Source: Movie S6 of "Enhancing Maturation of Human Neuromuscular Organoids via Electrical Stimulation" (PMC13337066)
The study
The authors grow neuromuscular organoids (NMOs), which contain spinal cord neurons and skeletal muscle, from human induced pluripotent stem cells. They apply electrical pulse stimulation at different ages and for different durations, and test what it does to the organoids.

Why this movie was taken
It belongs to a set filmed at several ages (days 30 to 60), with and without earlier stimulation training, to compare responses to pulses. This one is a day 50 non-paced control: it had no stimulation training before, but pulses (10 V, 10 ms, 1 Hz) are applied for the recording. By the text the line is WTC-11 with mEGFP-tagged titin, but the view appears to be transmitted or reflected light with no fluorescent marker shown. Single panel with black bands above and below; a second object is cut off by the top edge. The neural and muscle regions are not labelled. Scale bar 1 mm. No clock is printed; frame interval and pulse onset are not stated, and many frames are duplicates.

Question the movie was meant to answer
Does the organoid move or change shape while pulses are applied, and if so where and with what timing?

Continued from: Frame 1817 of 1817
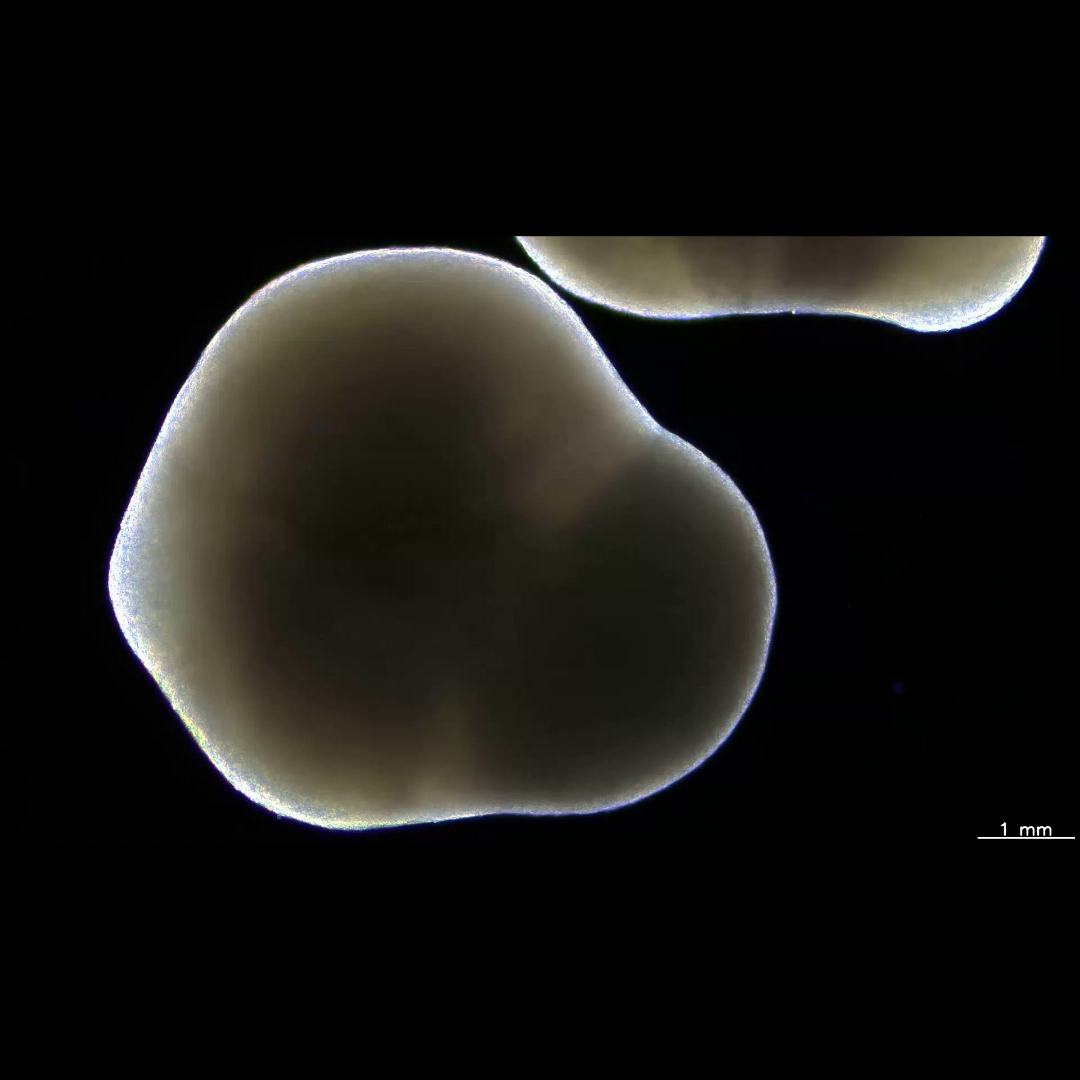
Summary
Neuromuscular organoids pair spinal cord neurons with skeletal muscle. Pulses can excite motor axons or depolarise muscle membrane directly; calcium release then lets sarcomeres shorten.

This untrained day 50 organoid, about 7 mm across with one smaller lobe, rested until about frame 257. The lobe then made one slow movement of about 10 µm, probably a weak spontaneous contraction. As the stimulation label appeared, between frames 317 and 321, the lobe's flank beside the upper cleft jumped inward, reaching about 55 µm from rest after a second stroke, while the tip bulged out by about 40 µm. The first responses summed because relaxation was slower than the gap between pulses.

The flank then twitched about every 30 frames to the end, fast in and slow out, with the underside moving the opposite way. Beats fell from about 14 to 7 µm. The standing pull eased to about 9 µm by frames 1213 to 1441, then crept back to about 20 µm.

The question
Yes, the organoid moves while pulses are applied. Movement is concentrated in the smaller lobe; the main body and visible neighbour move much less. Some 50 strokes follow the label with a mean period of 30.1 frames, and this rhythm is absent beforehand. If each pulse evokes one twitch, 30 frames are one second. Frames 317, 321 and 361 show the opening contraction.

The movie does not show the current, so locking to individual pulses is inferred from onset and period. It cannot tell direct muscle excitation from nerve-driven excitation. The paper's day 60 late-stage trained organoid beats several times more strongly, but it is older as well as trained, and a day 40 untrained one also beats, so single movies cannot isolate training.

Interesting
1. The first pulses produce a contraction several times larger than later beats, then it decays. Rested calcium stores or synapses might give more at first, or the tissue may stretch and slacken. The decay is clear; its cause is a guess. Calcium imaging with force recording, before and after rest, would separate these.

2. Are the twitches nerve-driven? Published NMOs contract under nerve control, and curare blocks it [PMC8782584]. In the paper's day 60 untrained movie, pulsed beating continues under curare (10 nM), somewhat reduced, which suggests direct muscle excitation, though that dose may block incompletely. Higher curare doses, or blocking axons with tetrodotoxin alongside direct stimulation of the muscle, would test this at day 50.

3. The moving lobe is separated from the main body by clefts and paler bands. It might hold most of the muscle, or simply be freer to move than the bulky body. The location of movement is clear; tissue identity is not. Titin-mEGFP imaging, with neuronal staining of sections, would decide.

